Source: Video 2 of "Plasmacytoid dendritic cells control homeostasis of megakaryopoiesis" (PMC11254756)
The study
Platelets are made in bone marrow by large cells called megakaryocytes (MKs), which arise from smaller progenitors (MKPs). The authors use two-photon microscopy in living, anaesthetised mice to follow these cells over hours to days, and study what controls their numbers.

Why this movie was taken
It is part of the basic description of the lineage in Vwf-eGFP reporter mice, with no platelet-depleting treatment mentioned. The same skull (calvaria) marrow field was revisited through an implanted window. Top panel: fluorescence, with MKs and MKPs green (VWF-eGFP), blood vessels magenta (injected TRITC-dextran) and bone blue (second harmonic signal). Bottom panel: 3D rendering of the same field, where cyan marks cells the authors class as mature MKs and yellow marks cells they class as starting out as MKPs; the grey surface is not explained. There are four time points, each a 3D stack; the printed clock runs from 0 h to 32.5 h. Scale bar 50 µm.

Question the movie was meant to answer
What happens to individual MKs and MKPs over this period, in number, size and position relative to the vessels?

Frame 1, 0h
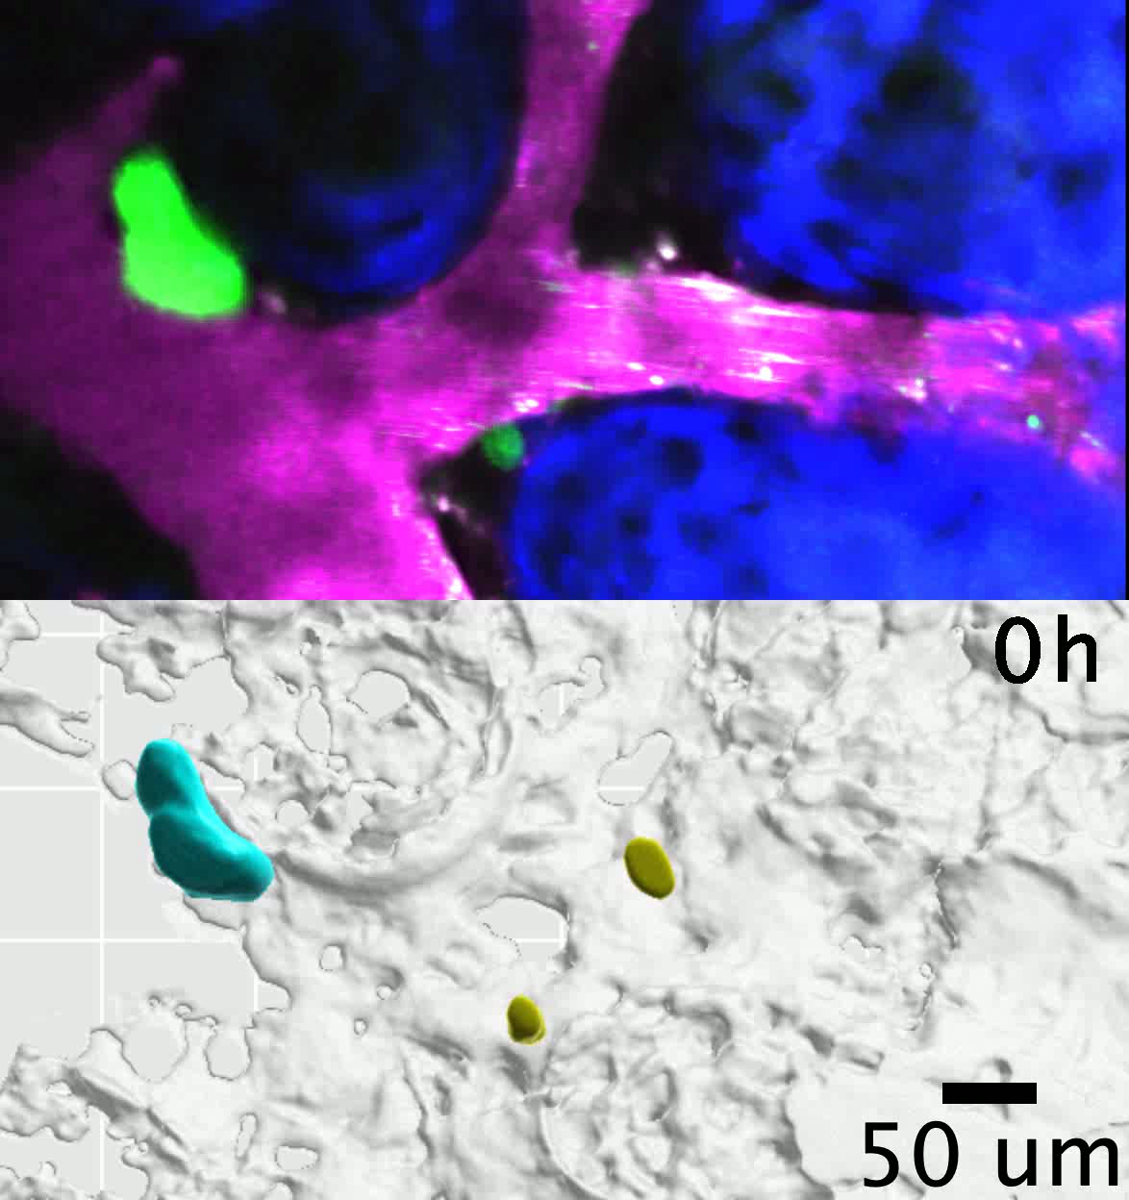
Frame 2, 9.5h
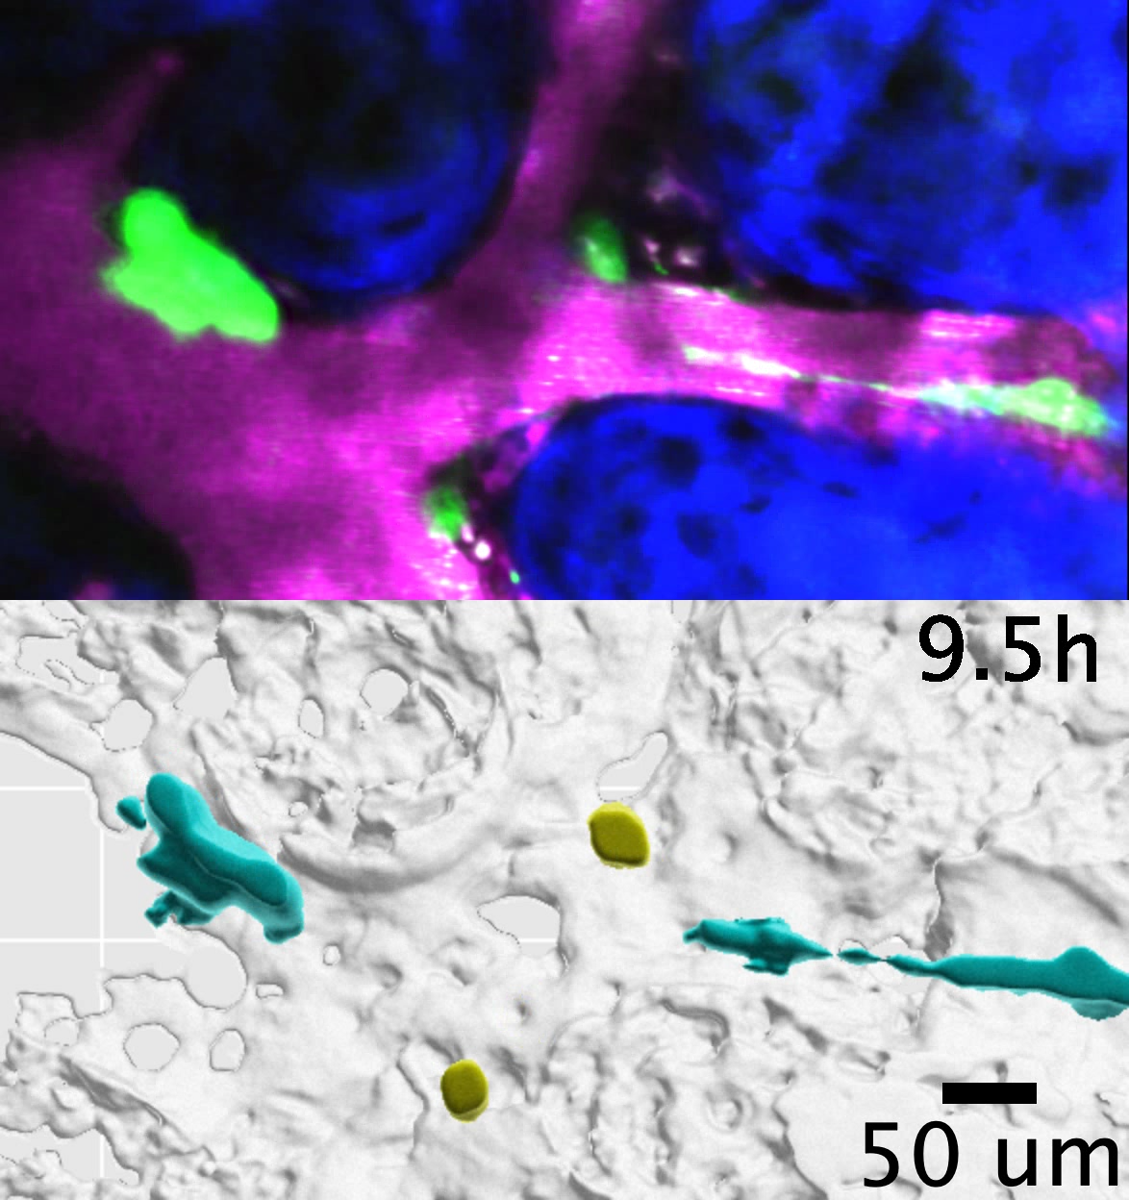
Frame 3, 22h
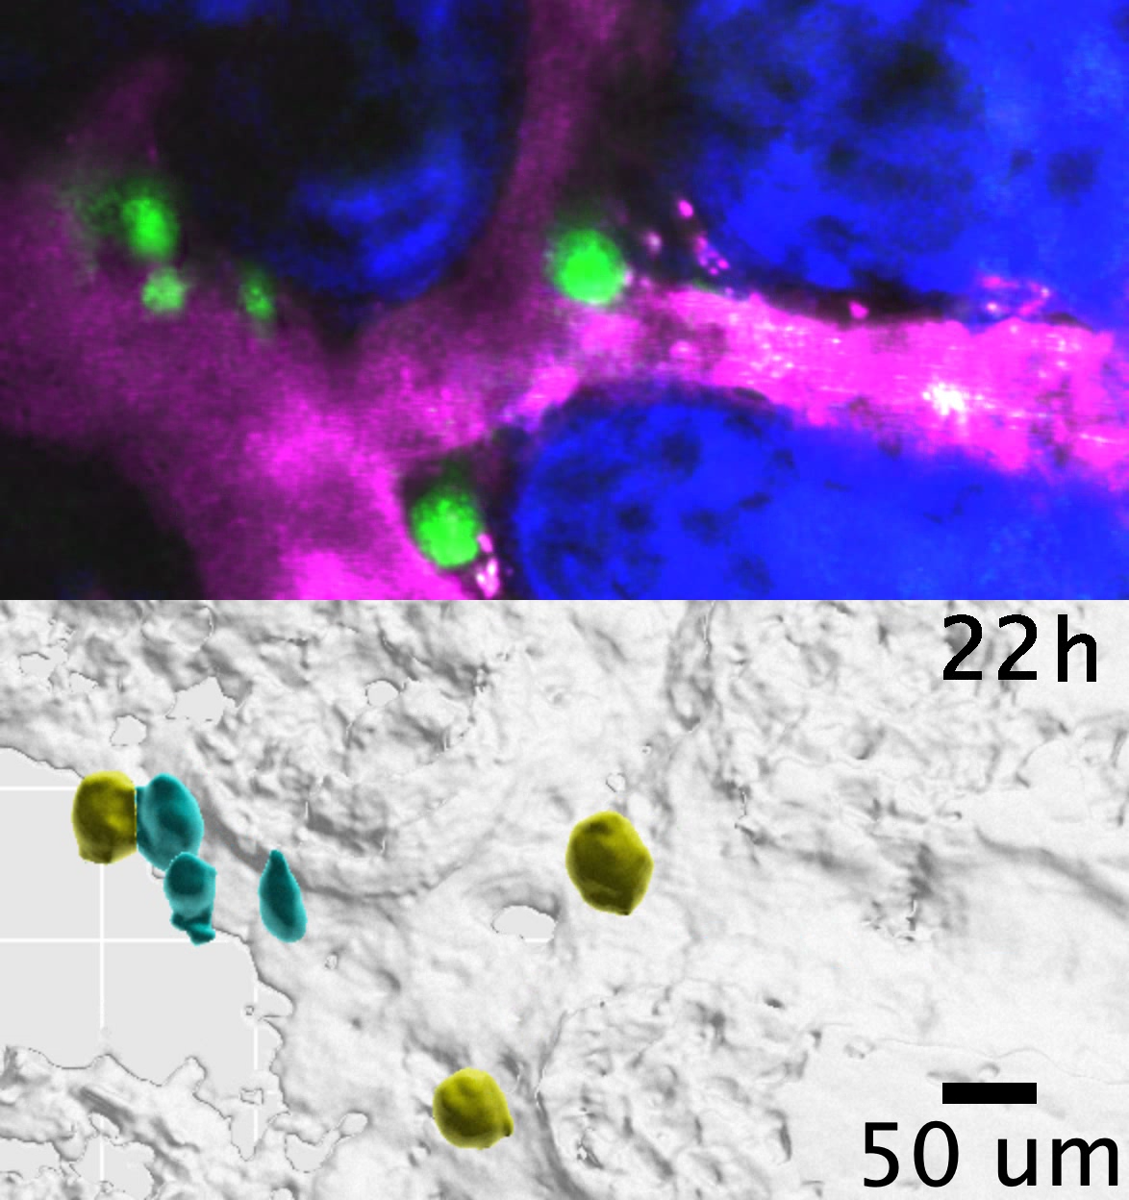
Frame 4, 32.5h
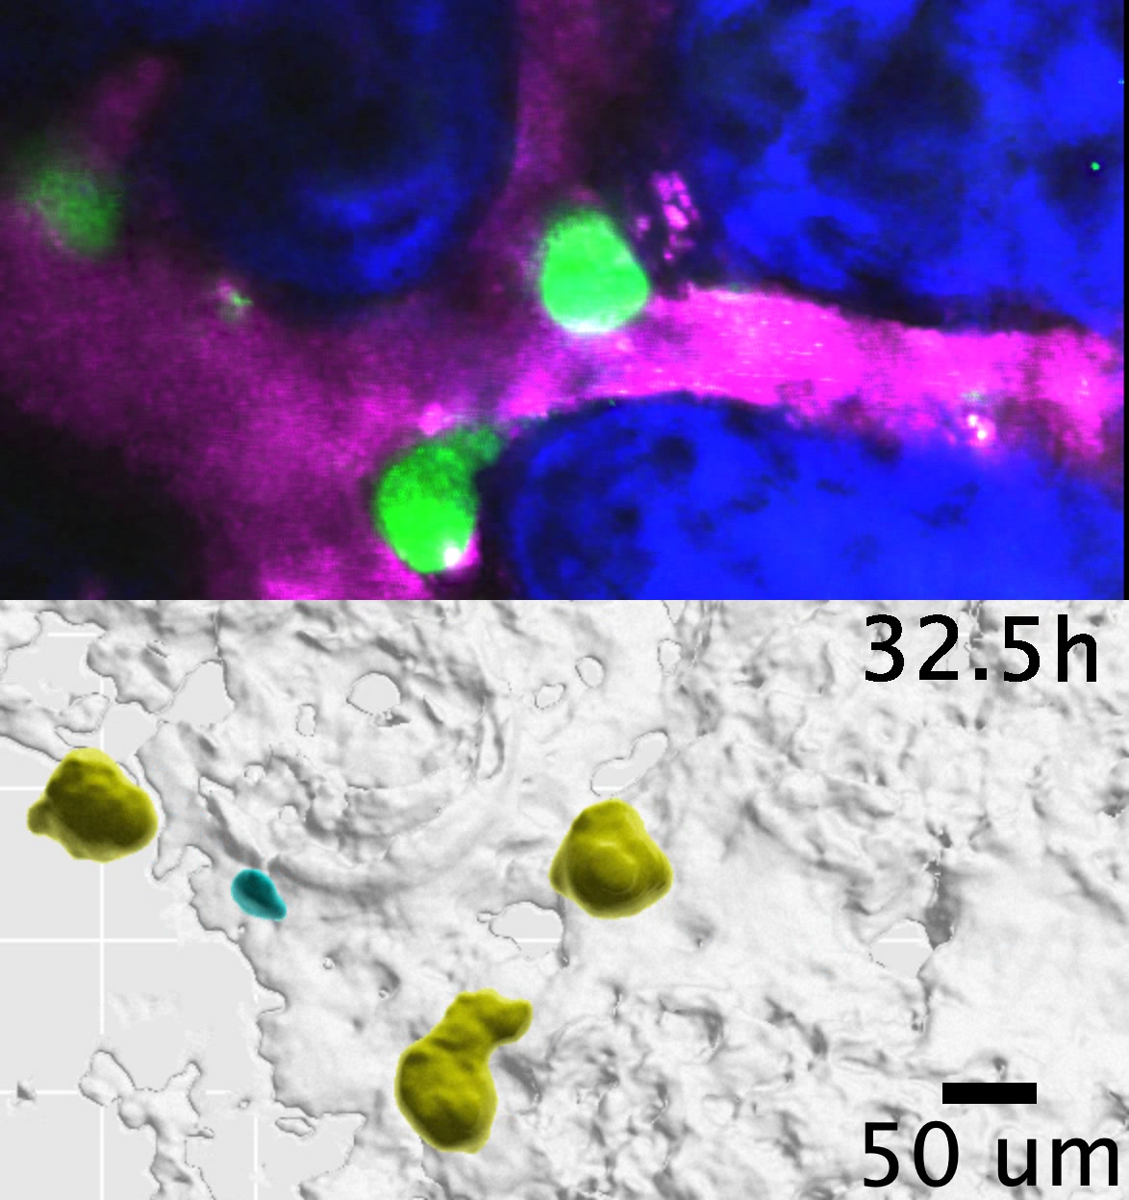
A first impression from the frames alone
Very long MK-class body lies inside a perfused vessel, then disappears. At 9.5 h a GFP-positive body about 230 µm long, made of two segments joined by a very thin bridge, lies along the lumen. At 22 h dextran occupies that site. A freely flowing cell should not be captured coherently through a scanned 3D stack, so it was probably anchored or lodged. It could be a flow-drawn proplatelet, a large protrusion, or an entire MK that entered the vessel. From other work, whole MKs and large fragments can leave marrow and release platelets elsewhere, so the fate of this cell matters to how MK loss is counted.

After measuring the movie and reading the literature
Megakaryocyte material stretched along a bone marrow vessel
At one of four visits, a strip of platelet-forming cell material at least 130 micrometres long lay along a marrow vessel and was no longer recognisable 12.5 hours later, an event the authors themselves mark as platelet release and which resembles release already filmed in mouse skull marrow.

Platelets are shed by megakaryocytes (MKs) that sit against marrow vessels and push cytoplasm into the blood. The first reader saw a 230 µm green body in a vessel at 9.5 h, absent at 22 h. This is one body at one of four visits in one field.

The observation holds only in part. The bright outline spans about 240 µm. Its right segment is truly green: 66% of pixels are clearly greener than red, against 98% and 96% in the MK and MKP controls and about 0-1% in ordinary vessel streaks. Its left segment scores 1% and has the streaks' colour, so it may be a streak, although the authors included it in their surface. The secure length is about 130-140 µm, cut by the field edge. Green excess is essentially absent at the other visits, and bone drift is under a pixel. Dextran is not displaced by the body, so its depth is unproven; a saturated white patch remains at 22 h.

The reader argued that the body must have been anchored or lodged. That is untested. In favour, single image rows through the right segment reach 111 µm and its edges slope differently, unlike a sheared round cell, provided the fast scan axis is horizontal, which is only weakly supported. Against, moving objects do streak in this vessel, and the paper's other raw panel at 9.5 h shows only green grains here, evidently another plane or projection. Extent through depth is therefore not shown.

The best reading, about 70%, is an MK being used up in platelet release. If round in section, the right segment would hold roughly one MK's worth of cytoplasm, so protrusion, large fragment and whole cell cannot be separated without raw slices and a nuclear label.

The paper already shows the event: Fig. 1c labels the body 'Fragmenting MKs' and marks thrombopoiesis beside it, the text says such MKs vanish within hours, and Extended Data Fig. 2b gives another MK fragmenting at a vessel. The kind is also known: long proplatelets released into skull sinusoids of wild-type mice, whole MKs and very large fragments in RhoA-null mice, and large protrusions as the main route in unstressed marrow. Whole-cell entry is rare in controls. What remains is the size of one body. It cannot show that MK loss is miscounted. Interest is low.

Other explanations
(1) Whole MK in the lumen, or a very large detached fragment lodged there: about 18%. For: MK-sized volume estimate; no visible parent cell at 0 h. Against: intact intraluminal MKs are rare in controls; no nuclear marker, so untested. Overlaps with the main reading.
(2) Motion artefact, a cell or clump moving during the raster: about 8% for the right segment. For: streaks 15-53 µm long lie in the same vessel and direction; the body is largely missing from the other published plane. Against: single-row chords in the right segment are median 83, maximum 111 µm, far above an MK diameter; left and right edges slope differently (dx/dy 4.1 vs 0.8); its centre line (dx/dy 2.5) is steeper than the streaks at 9.5 h (5.1-12.4). All this assumes the fast axis is horizontal, which noise stripes support only weakly. If the slow axis ran along the vessel, stretching could mimic length. Scan speed not found in the passages read. For the LEFT segment alone, a bright streak is a live alternative, because its colour equals the streaks'.
(3) Body above or below the vessel: about 3%. For: dextran not displaced. Against: alignment within the vessel outline. Raw slices unavailable.
(4) Registration, display or autofluorescence for the right segment: about 1%. Drift under 1 px; green unlike streaks.

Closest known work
Nearest: PMC5481742 (opened at passages). Same: two-photon imaging of skull marrow; wild-type MKs release long proplatelets into the vascular sinus; RhoA-null mice show intrasinusoidal MKs and release of very large proplatelet-like fragments. Differs: MKs followed over time as they release, and the very large forms are in mutants. Left as new: only the size of one body in an unstressed mouse.
PMC6211653 (opened at passages): in unstressed mouse femur over 90% of MKs entering sinusoids do so as large protrusions (>3 µm, typically 4-10 µm wide); free ones lie in the lumen. Differs: the right segment here is 13-29 µm wide by threshold.
PMC12507435 (opened at passages): whole MKs enter the lumen when β1/β3 integrins are lost; rare in controls.
PMC11186502 (opened at passages): platelet release into sinusoids in femur sections; no in vivo length found.
PMC10572188, PMC8063926, PMC9745136: abstracts only.

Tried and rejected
Accepting 240 µm as GFP-positive: dropped, the left segment fails the colour test that MK and MKP controls pass. Dextran displacement: failed. Identifying the 22 h white patch: failed, saturated. Misregistration: rejected. Simple raster shear of a round cell: rejected for the right segment if the fast axis is horizontal, an axis only weakly established. Repeat in Videos 1 and 3: not testable. A published in vivo proplatelet length to compare: not found.

